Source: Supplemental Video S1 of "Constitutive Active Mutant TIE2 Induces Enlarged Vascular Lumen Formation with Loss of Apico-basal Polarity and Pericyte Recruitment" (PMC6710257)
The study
The authors use human umbilical vein endothelial cells (HUVEC) engineered to express TIE2-L914F, a constitutively active form of this tyrosine kinase receptor and the most frequent mutation in venous malformation patients. They compare these cells with control HUVEC in tests of growth, migration and vessel formation in culture.

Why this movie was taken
It records free cell movement in a monolayer without a scratch wound; a companion movie covers the wound response. For this analysis the cells were kept non-confluent (about 30% confluency) and 10–12 cells per monolayer were tracked in time-lapse images over 2 h. Left panel: HUVEC. Right panel: HUVEC-TIE2-L914F. The images are greyscale, apparently phase contrast, with no fluorescent marker. No clock or scale bar is visible in the first and last frames; the frame interval is not given, and it is not stated that the movie covers exactly the 2 h analysed.

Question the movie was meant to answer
How do individual cells of each line move when there is no wound, and how do their speeds and paths compare?

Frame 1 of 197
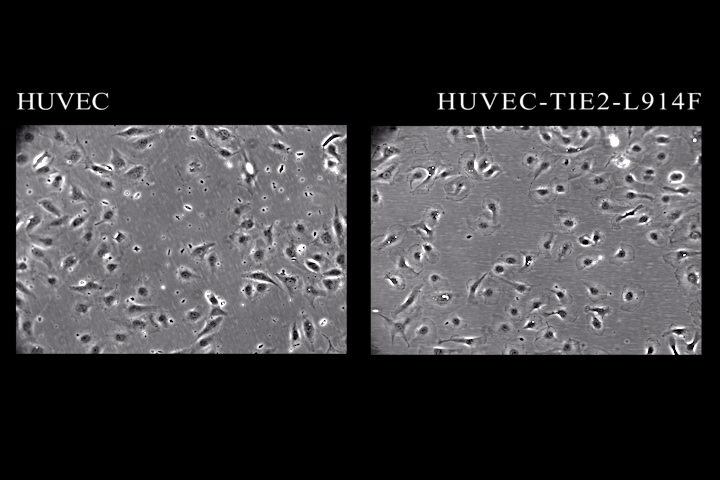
These are human umbilical vein endothelial cells crawling on a dish, sparse enough that most have free substrate beside them and few neighbours to hold them in place. An endothelial cell moves by pushing out a thin, actin-driven lamellipodium, gripping the substrate through integrins, and pulling its body and rear forward with actomyosin. TIE2 normally responds to angiopoietins and, in confluent endothelium, supports survival and quiescence through PI3K–AKT; the L914F kinase mutation makes it signal without needing ligand. The experiment asks whether that constant signal changes how fast and how straight single cells travel when no wound gives them a direction.

The two populations already differ in shape. Many TIE2-L914F cells are spread into broad, very thin skirts around a compact nuclear region, some nearly all round and others fan-shaped to one side, with a few spindle-shaped cells among them. Control HUVEC look more often tapered or angular, with less obvious lamellae. Wide lamellae suggest strong protrusion, probably through PI3K and Rac, but a skirt on all sides could mean spreading without net travel. One mutant cell is rounded with a bright halo, either entering division or loosely attached. Speed and path cannot be judged from one frame.

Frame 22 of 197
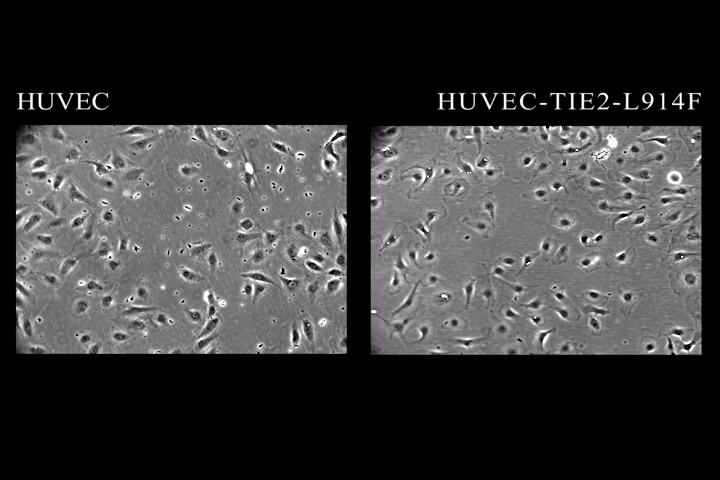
Both populations are crawling, but in short steps: most cells I can follow shift by less than their own spread width, so protrusion is outpacing net travel. TIE2-L914F cells mostly reshape their margins. One isolated mutant cell widens an irregular, ruffled skirt while its nucleus drifts only slightly, which fits the earlier caution that broad lamellae need not mean translocation. Others are more polarised: a tailed cell pulls in its long trailing process with little movement of its body, probably by actomyosin contraction and release of rear adhesions, while another draws out into a spindle.

Control HUVEC also move: some flatten or lengthen, while a large spindle-shaped cell stays nearly in place. No clear speed difference between the lines is evident yet.

The haloed mutant cell has become more circular but has not cleaved. Mitotic rounding remains possible, as does loose attachment. A touching mutant pair draws slightly apart, perhaps recent daughters, though no division was seen.

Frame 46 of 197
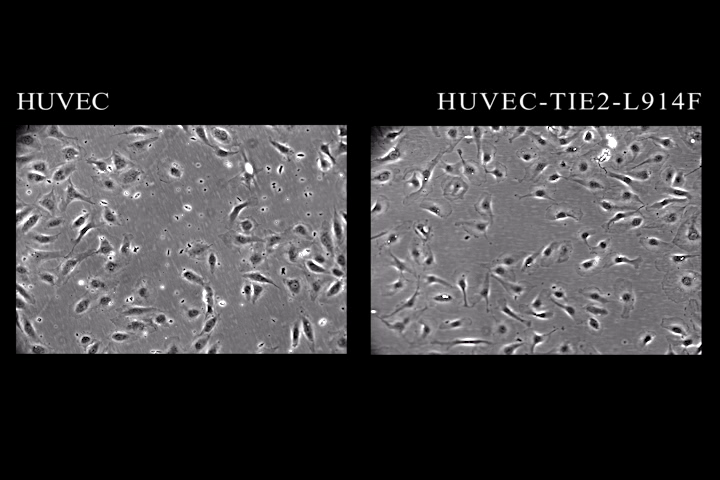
The haloed TIE2-L914F cell was in mitosis: it cleaves into two bright, rounded daughters, which then lose their halos and begin flattening back onto the dish. This settles the earlier doubt about loose attachment. Division is not evidence for the mutation's effect, since one event says nothing about rate. The movie shows a new image only every third frame, so the cell stayed rounded for at least 11 images before cleaving and its daughters flattened within two to four. If flattening takes tens of minutes, as is common in cultured cells, images are several minutes apart and the 66 of them probably span more than 2 h.

Several mutant cells are also breaking symmetry. The isolated cell with the all-round skirt loses its lamella along one side, which becomes a thick, bright edge close to the nucleus, leaving a crescent; a fan-shaped neighbour narrows into an elongated cell with a spread end. Probably RhoA-driven contraction retracts one side while Rac sustains protrusion elsewhere. Net displacement is still small.

Control HUVEC repolarise too: one extends into a curved spindle, and another shifts across open substrate behind a thin lamella. Mutant bodies move slightly farther than control bodies, but the ranges overlap too much to call a difference.

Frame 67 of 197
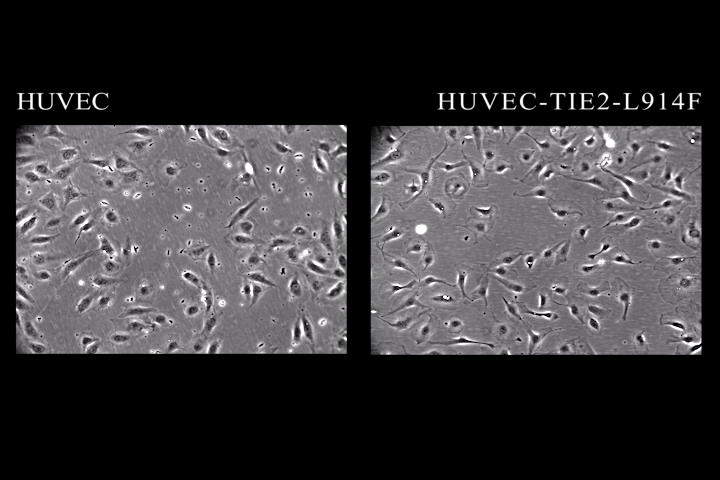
One TIE2-L914F cell quickly gives up its hold on the dish. It is already contracted, with a bright edge, then within about three frames becomes a mottled sphere and soon a smooth, intensely bright ball that stays put. Rounding requires disassembly of adhesions and cortical contraction. Entry into mitosis would do this, but the shrunken start and mottled, possibly blebbing surface also fit apoptosis. Cleavage or re-spreading would favour division; it shows neither yet.

Other mutant cells are turning protrusion into front–rear polarity. One with a broad skirt now has a fan of lamella and a narrow trailing tail, and one of a close pair swings its long axis around behind a wide, thin edge. Their bodies move much less than their margins, probably because rear release lags front extension. Some lamellae look sharper only because focus recovered.

In the control HUVEC, one curved cell straightens into a long spindle and a haloed cell narrows and elongates. Most others hold position, so mutant cells look more changeable in shape but not clearly faster.

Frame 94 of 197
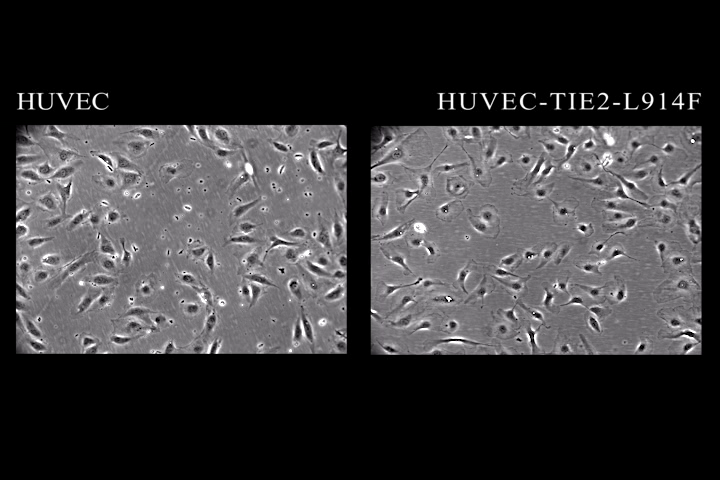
Cells in both lines release their rears, and these releases are abrupt. A small control HUVEC holds a long tail for several frames, then pulls it in within about two new images and becomes compact beside its neighbour. A tailed TIE2-L914F cell does much the same and then spreads broadly. This timing suggests that actomyosin tension builds until the rear adhesions let go.

Other control cells contract more gradually: a star-shaped one loses side arms and narrows to a concave-edged spindle, and another thickens and shortens. Control shapes are therefore more changeable than my last note implied, but their bodies travel little. Mutant bodies now shift about twice as far as control bodies over the interval (median), the first clear speed difference between the lines.

The mutant crescent cell regrows lamella where it had retracted and becomes broadly skirted again while its nucleus stays nearly in place, so its polarity did not last. For this cell, such resetting probably costs net travel.

The bright mutant ball turns mottled and irregular without cleaving or re-spreading. That leans toward blebbing and death, but delayed mitosis is not excluded.

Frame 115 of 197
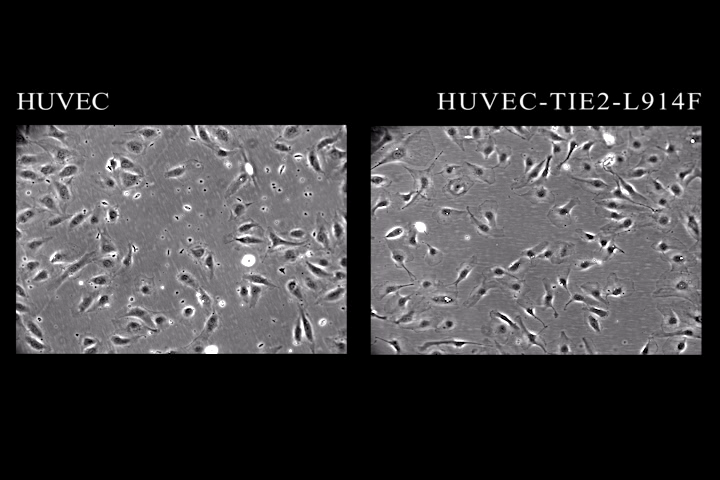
Adhesion loss now rounds up control HUVEC too. One flat control cell stays spread for most of the interval, then becomes mottled and, within a few more frames, a smooth bright ball. A second cell at the edge of the field, already narrowed to a haloed spindle, shortens step by step into another bright ball. Mitotic entry is likely for the first, since it was well spread until it rounded, but without cleavage detachment or death remains possible. Its mottled stage makes that texture weaker evidence for apoptosis in the still-uncleaved mutant ball.

The re-skirted TIE2-L914F cell now reverses its front–rear axis. Lamella disappears from both flanks of the side where it had persisted, leaving a tapering process there, while a broad lamella remains on the side that was bare when the cell was a crescent. The nucleus hardly moves, so the new axis comes from local protrusion and retraction, probably through shifting Rac and RhoA activity. Another skirted mutant narrows into a fan.

Control cells repolarise as well: one draws its irregular lamella into an oblong body and advances slightly, while a spindle shortens toward its nucleus. Mutant bodies again shift farther than control bodies, about one and a half times over the interval.

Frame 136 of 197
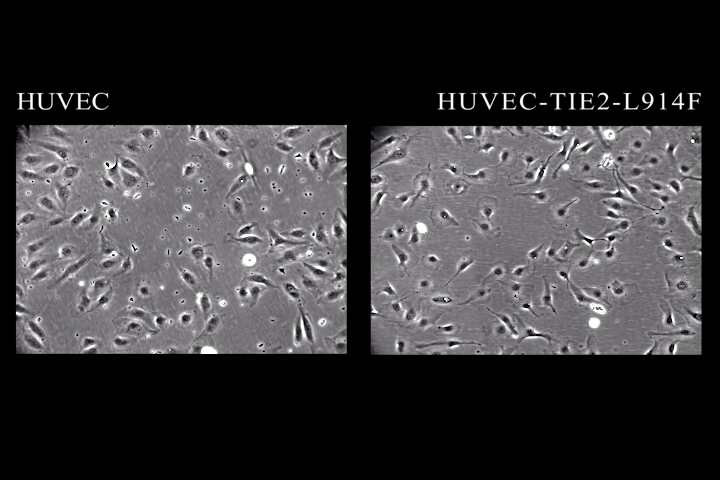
Two ways of losing adhesion now separate. A haloed oblong TIE2-L914F cell rounds up, shows a divided interior, and within a few frames appears as two small flattened daughters: a completed mitosis. Elsewhere a compact, oblong mutant cell collapses abruptly into a smooth ball, and its flat neighbour soon becomes bright and mottled. Neither has cleaved, so division or detachment with death remains possible. The first mutant ball has now stayed round more than twice as long as the first dividing mutant was seen to, making delayed mitosis unlikely. The control ball has been round for less time than that dividing cell, so it still fits a normal division.

Other mutant cells are withdrawing their rears. One keeps a broad front lamella while its thick tail thins to a strand, and another pulls in its long process late in the interval. Both bodies hardly move, consistent with contraction and de-adhesion without much traction from the front.

One control HUVEC, by contrast, becomes compact and travels across open substrate, back over ground it had crossed in the opposite direction earlier. It is an exception: most control bodies move little, and the median mutant body shifts about twice as far.

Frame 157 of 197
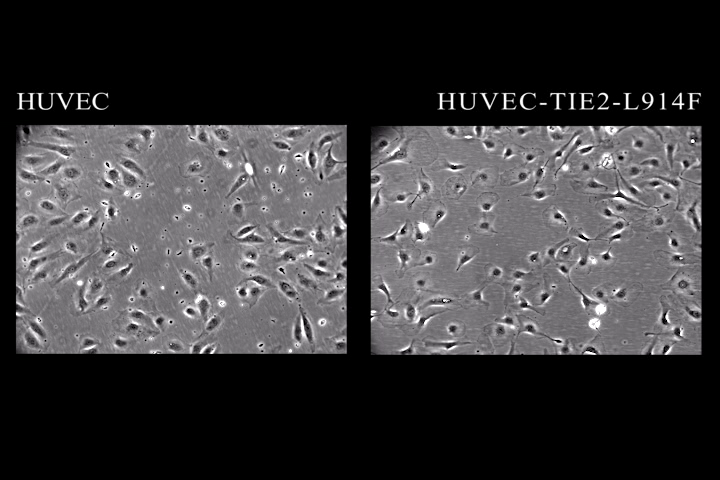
The persistent control HUVEC ball completes mitosis. The cell elongates, becomes two-lobed within a few frames, and then separates into two daughters that quickly lose their halos and flatten side by side. The cleavage furrow is presumably closed by a RhoA-driven actomyosin ring; afterwards, rebuilt integrin adhesions would let the daughters spread. The cell was round for about 12 new images, close to the minimum seen for the first dividing mutant, and this long wait with a fast exit fits a cell held until its chromosomes align. The second control ball, at the field edge, also loses its brightness and flattens, probably after division, though cleavage is not clear.

Among TIE2-L914F cells, the mottled neighbour rounds into a smooth ball while the earlier ball beside it becomes dark-creased and uneven. Neither cleaves, and given the control's long wait, mitosis remains possible for both.

Elsewhere, a tailed mutant cell draws in its rear process with little body advance, and most control cells nearby hold position. Division makes the most abrupt changes here, but migration continues: the median mutant body again shifts about twice as far as the median control body.

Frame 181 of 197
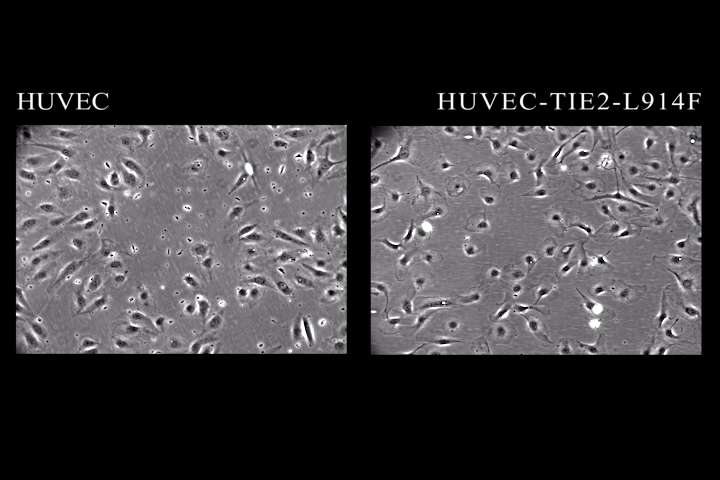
TIE2-L914F cells continue to swap one adhesion for another, and some change direction with little travel. A three-armed mutant cell holds its body almost still while one arm loses its branched, thread-like tip, apparently leaving a small fragment on the dish; the opposite arm ends in a widening lamella. Probably adhesions fail at one end under actomyosin tension while Rac-driven actin growth builds the other. A nearby cell draws in its short tail over about 12 frames and spreads a lamella on the opposite side, and an isolated tapered cell becomes compact and re-skirted with only a small shift.

Control HUVEC remodel as well: an angular cell withdraws a long process and broadens, while most neighbours stay close to their places. These near-stationary mutant cells are not typical of their line, whose median body shift is about one and a half times that of control.

The later pair of mutant balls still has not cleaved, and one becomes ragged in outline by the end. That raises the likelihood of blebbing and death for this cell, though mitosis is not excluded.

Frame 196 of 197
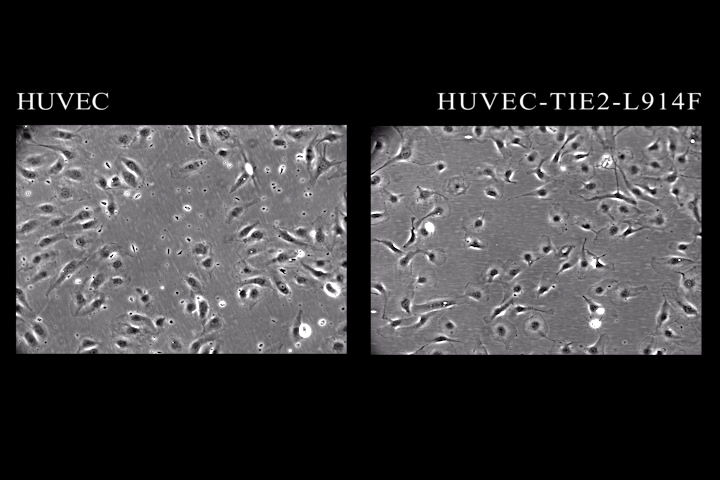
Two control HUVEC let go of the dish and round up, probably entering mitosis. In one, a taut spindle shortens progressively into an oval and then a haloed ball. Its dark centre lies along the old spindle axis and shrinks to a spot as the cell thickens, so it is probably the last of the flattened body rather than a metaphase plate. The other stays flat at first, then retracts its margin within a few frames and becomes a haloed oval. Adhesion disassembly and RhoA-driven cortical tension would produce both changes; neither cell has cleaved, so division remains unproven.

TIE2-L914F cells keep reshaping. One skirted cell narrows and draws out a tail, a fan-shaped cell regains an all-round skirt, and another sends a broad arched process toward its neighbour. The later pair of mutant balls remains uncleaved; both have now been round well beyond the control's wait before division, which favours arrest or death without proving it.

The movie thus shows active, frequently repolarising cells in both lines, but mutant bodies travel farther: over matched stretches of the movie the typical mutant cell is displaced about 1.7 times as far as the typical control, while paths are about equally straight.

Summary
Endothelial cells crawl by coupling actin-driven lamellipodia and integrin adhesion at the front to actomyosin contraction and adhesion release at the rear. Without a wound, both lines moved in changing directions. With no clock, times are frame numbers; a new image appears every third frame, 66 in all.

At frame 1, many TIE2-L914F cells had broad, thin skirts, while control HUVEC were more tapered. By frame 46, several mutant cells had broken symmetry into crescents, fans or spindles; one crescent cell regrew its skirt by 97 and by 115–121 had reversed its front–rear axis. Tails in both lines stretched and then released, abruptly around 67–94. Margins often moved more than cell bodies, but from 67 onward mutant bodies travelled clearly farther than control bodies.

Mitosis interrupted crawling in both lines: mutant divisions completed by 46 and 136, and a control ball present at 115 cleaved by 157. Two more control cells rounded by 196. Other mutant balls never visibly cleaved. RhoA, Rac and PI3K roles remain inferred.

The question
The movie answers this in relative terms. Following cell bodies in both panels (73 control and 79 mutant cells), the typical mutant cell was displaced about 1.7 times as far as the typical control over the same number of frames (95% range about 1.25–2.1). The lines did not differ in frames 1–22, differed marginally to 67, and then separated by about 1.5–2 times in every interval. The cells overlap widely: about a fifth of controls were faster than the median mutant.

Paths were about equally straight (net over total path, medians 0.5 and 0.6), so the mutants moved faster without a measurable change in persistence. One control cell travelled out and then back to near its start (returning at 115–136), an example of reversal in an unstimulated cell.

This is one field per line. Absolute speeds need the scale and image interval, and the comparison assumes both panels share them; similar rounding and re-spreading times and no larger mutant nuclei give no sign of a mismatch. Other work also describes increased migration with loss of front–rear polarity in HUVEC overexpressing TIE2-L914F (PMC11303492), possibly citing this same study.

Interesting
1. Mutant cells can lose and regain an all-round lamella and even reverse their axis with the nucleus nearly still (frames 46–121; skirts also at 196), yet the line travels farther. Constant TIE2 signalling might spread Rac activity around the margin and speed turnover of fronts and rears. Confidence is high for the speed difference in this field, moderate for the behaviour, low for the cause. Test with Rac and PI3K biosensors, a TIE2 kinase inhibitor and a wild-type TIE2 control.

2. One mutant ball formed by frame 52 stays round to 196, about four times as long as the control ball that cleaved by 157; a later pair also outlasts it. This could mean mitotic arrest, failed re-adhesion or death. Confidence is high for persistence, low for fate or any link to the mutation. Test with histone–fluorescent protein and a caspase reporter, scoring many cells.

3. Neighbouring control cells become weakly aligned late in the movie (order about 0.2 by 181–196, where 0 is random), while mutants stay near random. Contact guidance might be weaker in mutants; in flow, TIE2-L914F endothelial cells derived from stem cells also align less (PMC11303492). Density differs locally, so confidence is low. Measure neighbour alignment at matched density, with VE-cadherin staining.

